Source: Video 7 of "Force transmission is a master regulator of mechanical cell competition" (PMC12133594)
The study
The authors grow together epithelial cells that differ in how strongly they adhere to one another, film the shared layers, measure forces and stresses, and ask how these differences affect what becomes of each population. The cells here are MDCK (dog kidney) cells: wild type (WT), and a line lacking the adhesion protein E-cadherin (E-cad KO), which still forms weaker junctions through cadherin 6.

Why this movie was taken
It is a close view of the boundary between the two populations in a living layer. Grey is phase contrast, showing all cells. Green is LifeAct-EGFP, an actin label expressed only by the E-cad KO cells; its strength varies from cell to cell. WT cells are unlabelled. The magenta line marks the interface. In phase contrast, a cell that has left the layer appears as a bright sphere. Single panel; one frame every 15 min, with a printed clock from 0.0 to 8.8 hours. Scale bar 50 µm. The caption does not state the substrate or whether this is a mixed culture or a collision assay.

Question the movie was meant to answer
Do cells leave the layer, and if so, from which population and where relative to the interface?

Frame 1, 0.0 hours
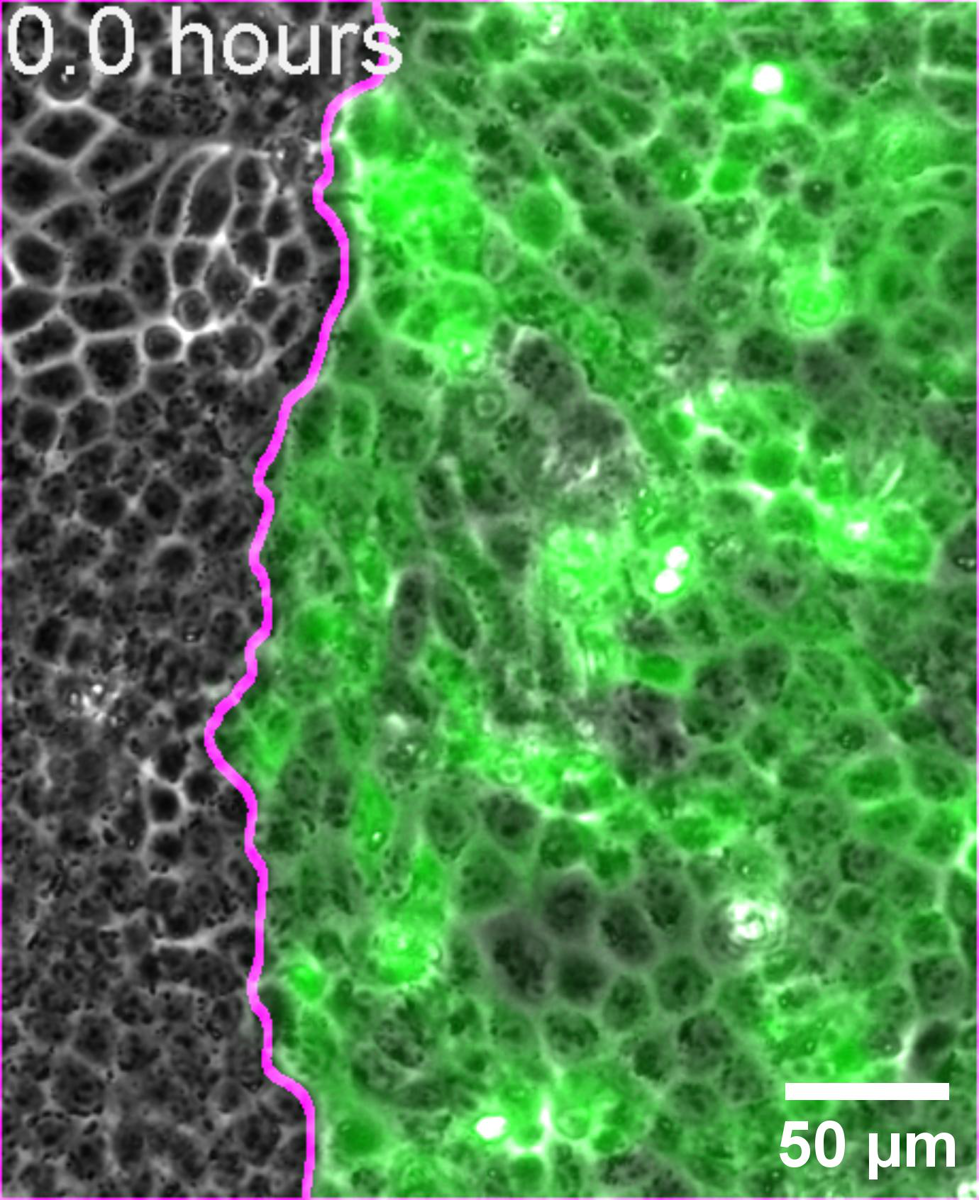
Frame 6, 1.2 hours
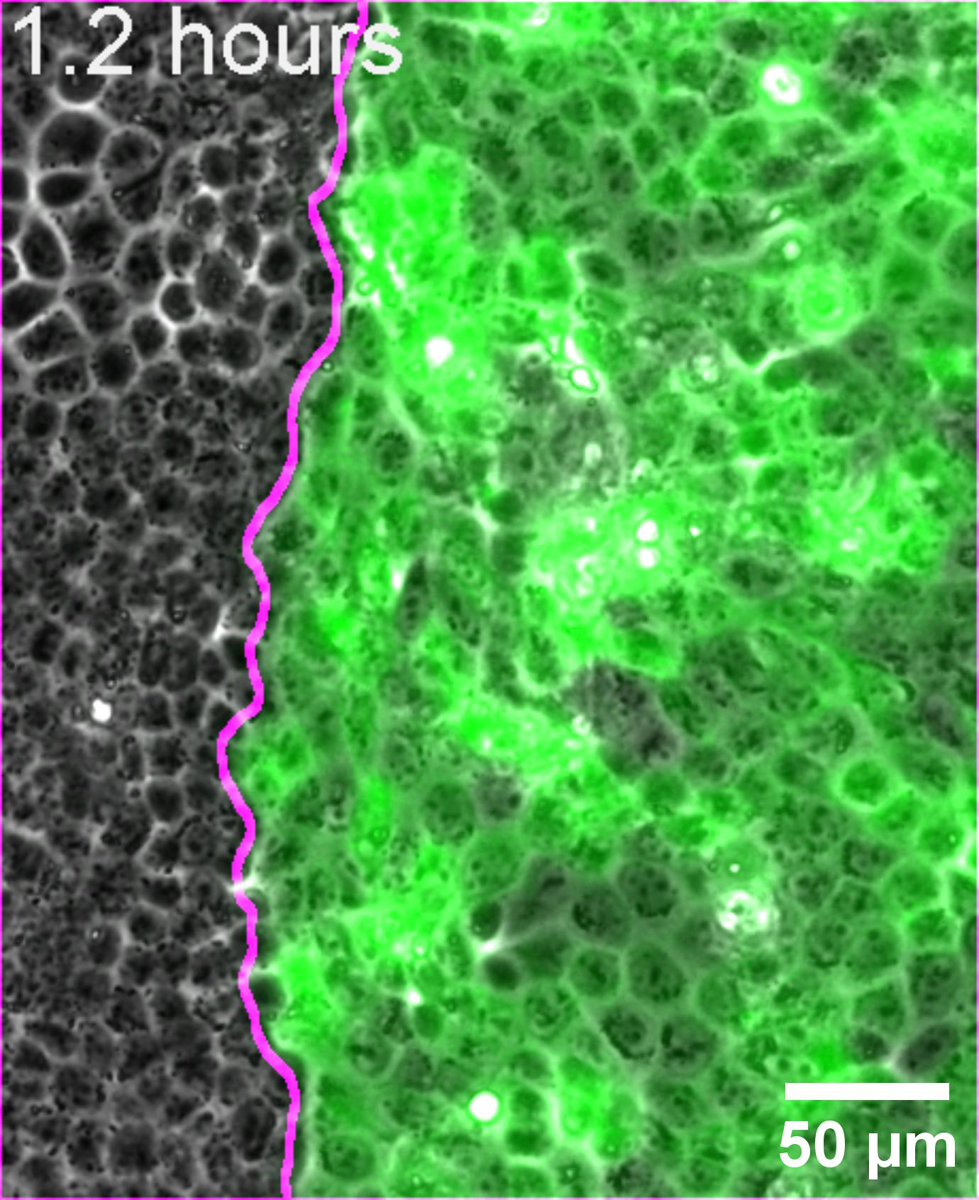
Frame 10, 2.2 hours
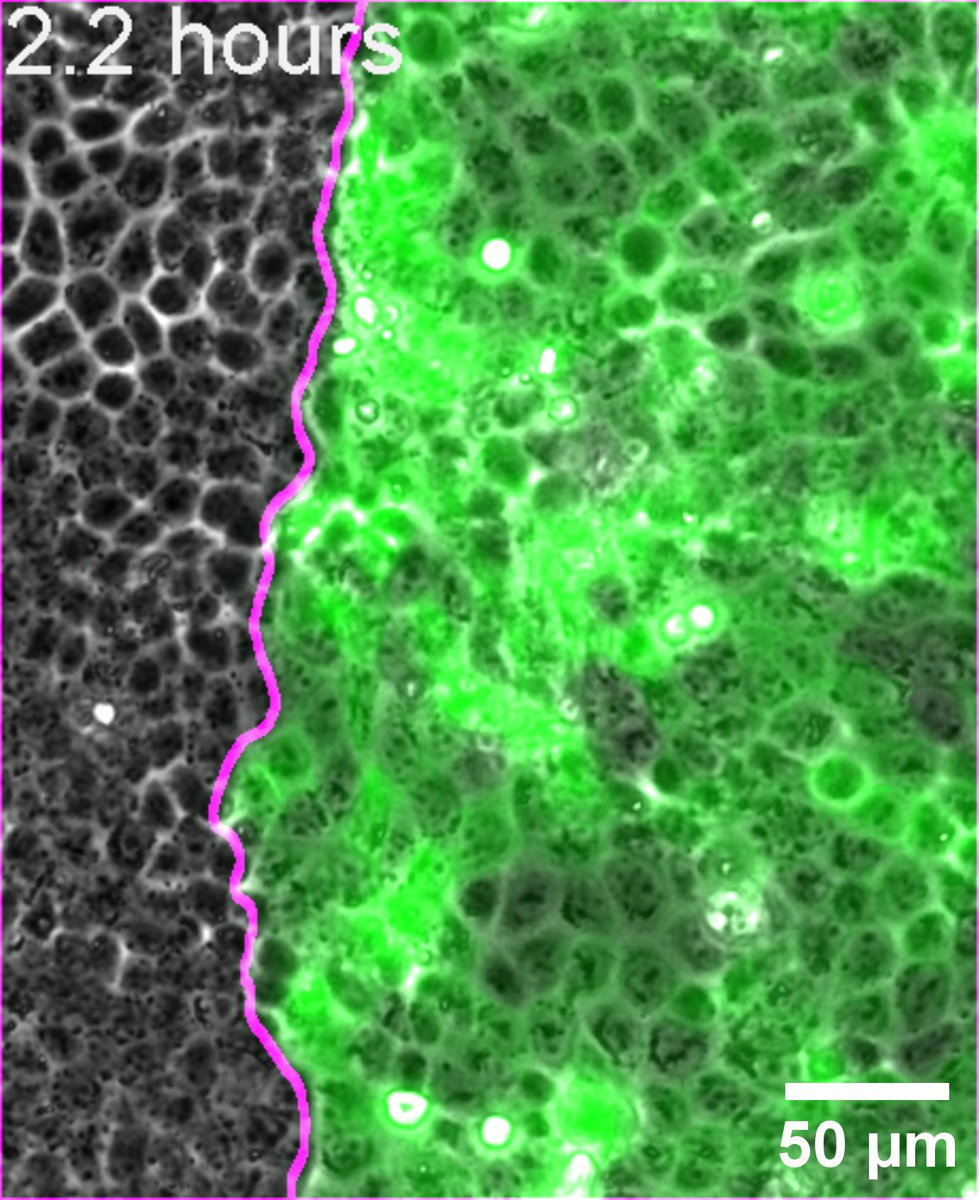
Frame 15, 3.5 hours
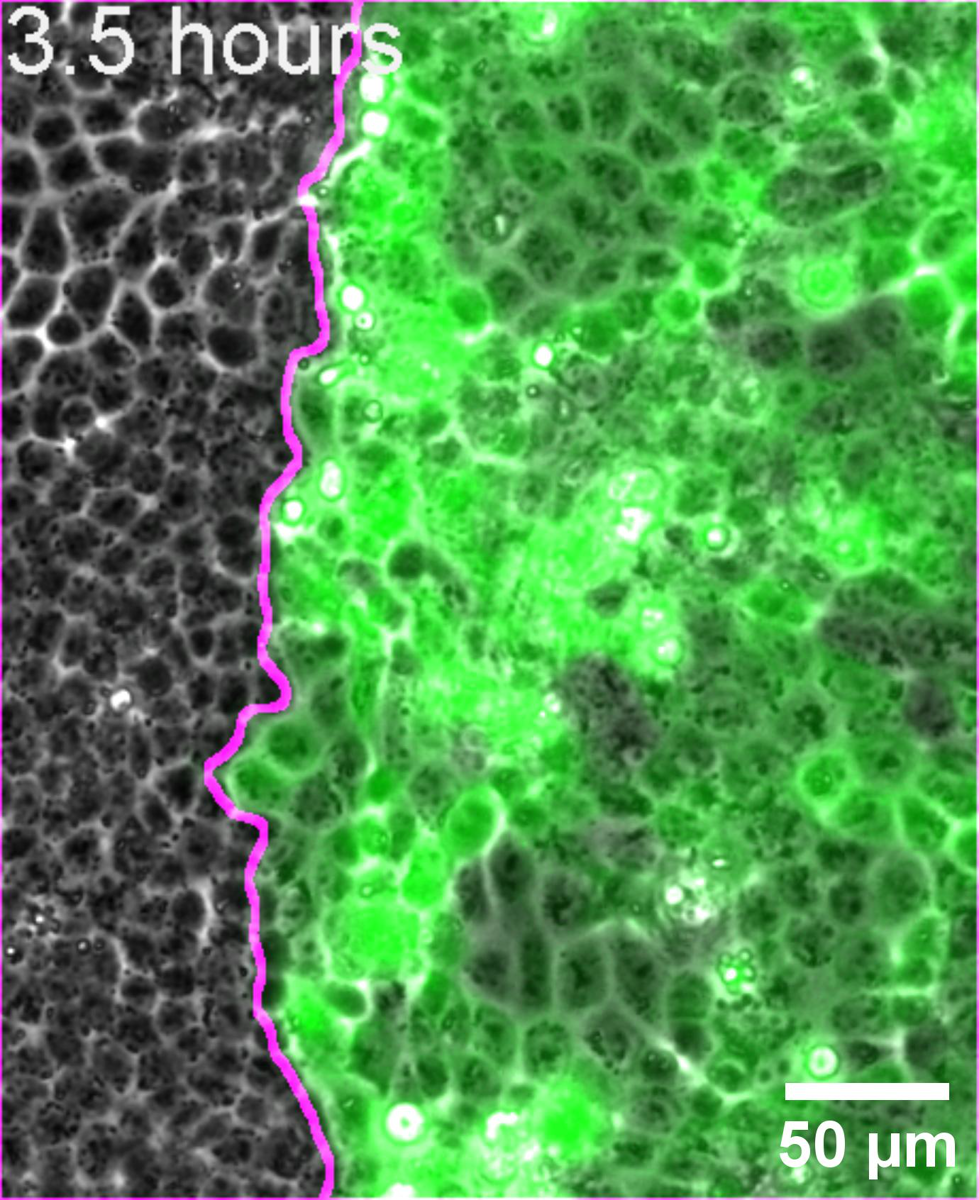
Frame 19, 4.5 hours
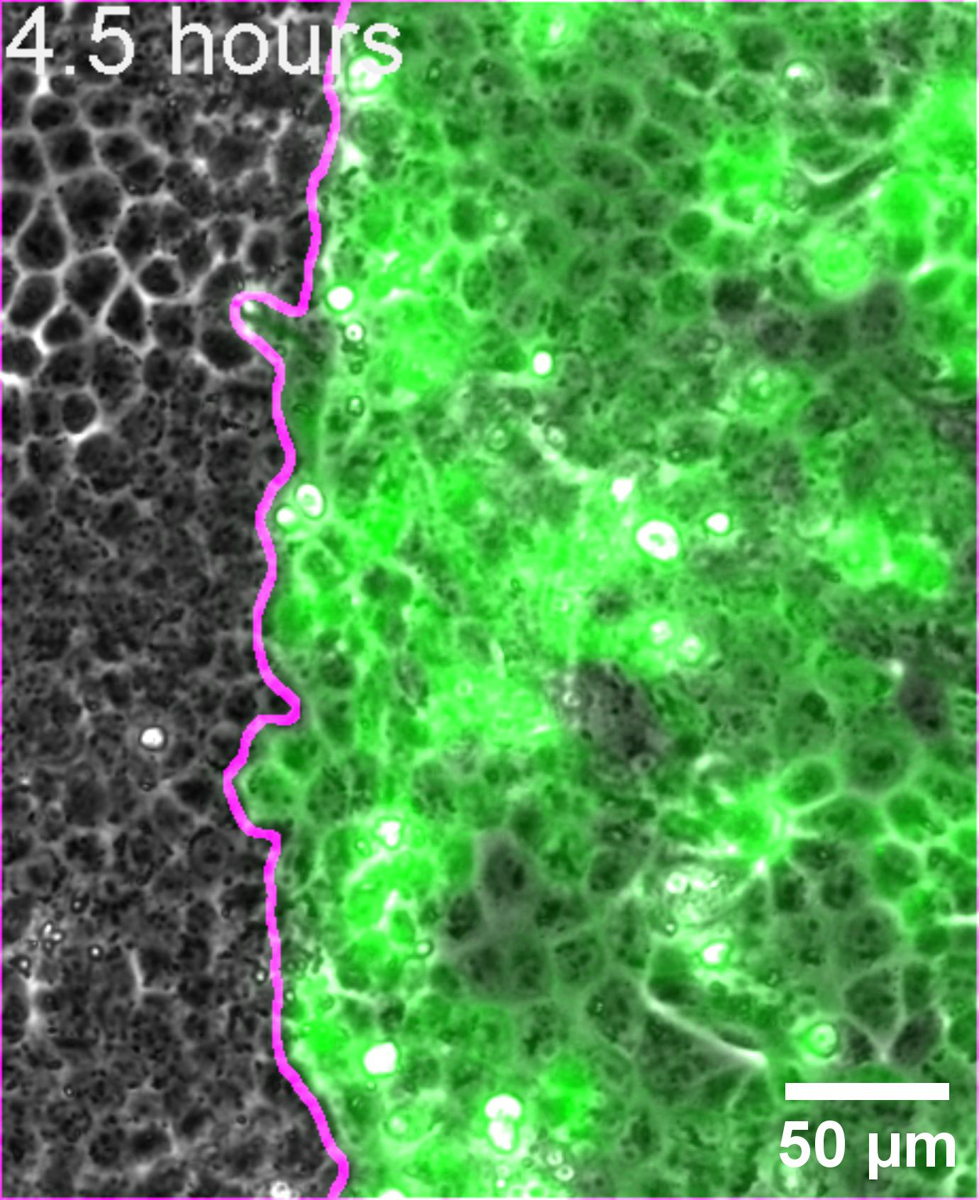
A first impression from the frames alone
KO cells are lost for hours along a front that does not move. Seen: bright bodies on KO territory rise from a handful to several dozen including fragments, about half of the compact new ones within 50 µm of WT, yet the front's mean position ends about where it began and no lasting gap opens. Inference: elimination is uncoupled from invasion over this period. Surviving KO cells probably replace lost area by spreading, division and flow, so territory may shrink only after this reserve is used up. Fragments inflate the body count, so the true number of lost cells is unknown.

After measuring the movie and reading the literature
Losing cells leave, but the border holds
In one field filmed for nearly nine hours, bright bodies that look like weakly adhesive cells leaving the layer pile up beside stronger neighbours while the border between the two stays put on average, a plateau that the paper's own graphs already show; what refills the space was not tested.

Not tested first: division, true cell density and cell flux by depth cannot be measured in this unlabelled phase movie, and there is no movie of mutant cells alone. The cause of the steady border is therefore inferred.

What is seen. The movie shows the border between wild-type cells and cells lacking E-cadherin. The mean border position ends 1 µm from its start and varies by at most 2.8 µm, including a small retreat in the middle hours; single stretches shift up to 12 µm either way. Bright bodies of at least 4.5 µm within 50 µm of the border on the mutant side rise from 0 to 19, against 3 to 3 on the wild-type side. Of 57 new bodies tracked on mutant territory, 29 arose in that strip, which is 23% of the area. Nine of the 29 are under 6 µm and may be fragments, and 12 do not last to the end. Even so, 20 to 29 unreplaced cells would have moved the border about 8 to 17 µm.

What may refill the space. The mutant sheet drifts toward the border at 0.89 µm/h on average and the wild-type sheet the other way at 0.40 µm/h. But the inflow is concentrated in the first three hours and absent in the next three, while losses continue evenly. Inflow alone therefore does not explain the balance. The paper reports normal division and rising density in such cultures, and the growth needed, about 1.3 to 1.8% per hour, is close to my reading of those curves. Division with some inflow is the likeliest account, about 65%.

The first reader's spreading reserve is not supported: a poor density proxy does not fall, and in the mixed-culture movie mutant cells look smaller by the time territory shrinks. That movie, one field, shows area flat for 11 h as bodies increase, then falling from 0.457 to 0.327.

The source paper already holds the finding. Extended Data Fig. 6a prints this field at 0 and 9 h with the border nearly unchanged and eliminated cells circled. Supplementary Fig. 2C(iii) plots a plateau then retreat after collision, n = 4 movies. Fig. 1c shows a few per cent loss by 9 h; its minority cultures shrink steadily without a plateau, so the plateau is not general. "Uncoupled" is too strong: territory does shrink by 24 h. The nearest other paper opened, PMC8137148, simulates a sorted interface that keeps its shape while losers decline. What remains new is only putting the mismatch into words.

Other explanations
1. Spreading reserve used up before retreat: about 12%. For: some large KO cells exist; inflow alone does not match loss in time. Against: density proxy not falling, published densities rising, KO cells shrinking in Video 3. Not excluded, because the proxy is poor.
2. Many bodies are fragments, drifting debris or broken tracks, so real loss is small: about 15%. For: 9 of 29 near-line tracks are under 6 µm, and 12 of 29 do not last to frame 34. Against: bodies ≥4.5 µm rise 0 to 19 near the line and 3 to 3 on WT; the KO mean, 83 per h per mm2, is near the paper's mixed-culture KO rates of about 90-130 over 9 h (by eye); the paper circles such bodies here as eliminated cells.
3. KO protrusions under WT hide a retreating line of cell bodies: about 5%. For: protrusions several µm long below WT are reported and seen in Video 9. Against: their length is short compared with 8-17 µm. Needs depth imaging.
4. Line-drawing or stage artefact: about 3%. Against: WT and KO drift in opposite directions and the line follows the green edge.

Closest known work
PMC12133594 (source, opened): same movie and same quantities. Nothing is left as new except stating the mismatch between loss and border position in words.
PMC8137148 (eLife 2021, passages opened), nearest other paper: MDCK WT v Scrib-depleted cells. In sorted simulations of contact-dependent killing the interface keeps its shape while losers slowly decline; loser-only cultures keep near-constant count and density. Same: sorted competition with slow loss at a stable-shaped interface. Differs: simulation, different losers, shape rather than fixed position.
PMC9276766 (Nat Commun 2022, passages opened): colliding MDCK tissues; the boundary moves down density gradients and shows very little average drift when tissues match. Differs: no competition.
PMC11850549 (abstract opening only): model steady state in which divisions balance removals.

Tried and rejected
Cell density by dark-spot counting in phase contrast: noisy, peaks fall on granules at near-fixed spacing; used only to say no large fall is seen.
Local front shift against local gain of bodies: r = 0.03 over 8 bins, too few.
Small-body counts: false hits on bright WT borders.
Cumulative displacement line in a check: spoiled by missing values, ignored.
Inflow as the sole refill: dropped, because its timing does not follow the losses.
Literature searches for a loser front that holds still during elimination: no closer match.

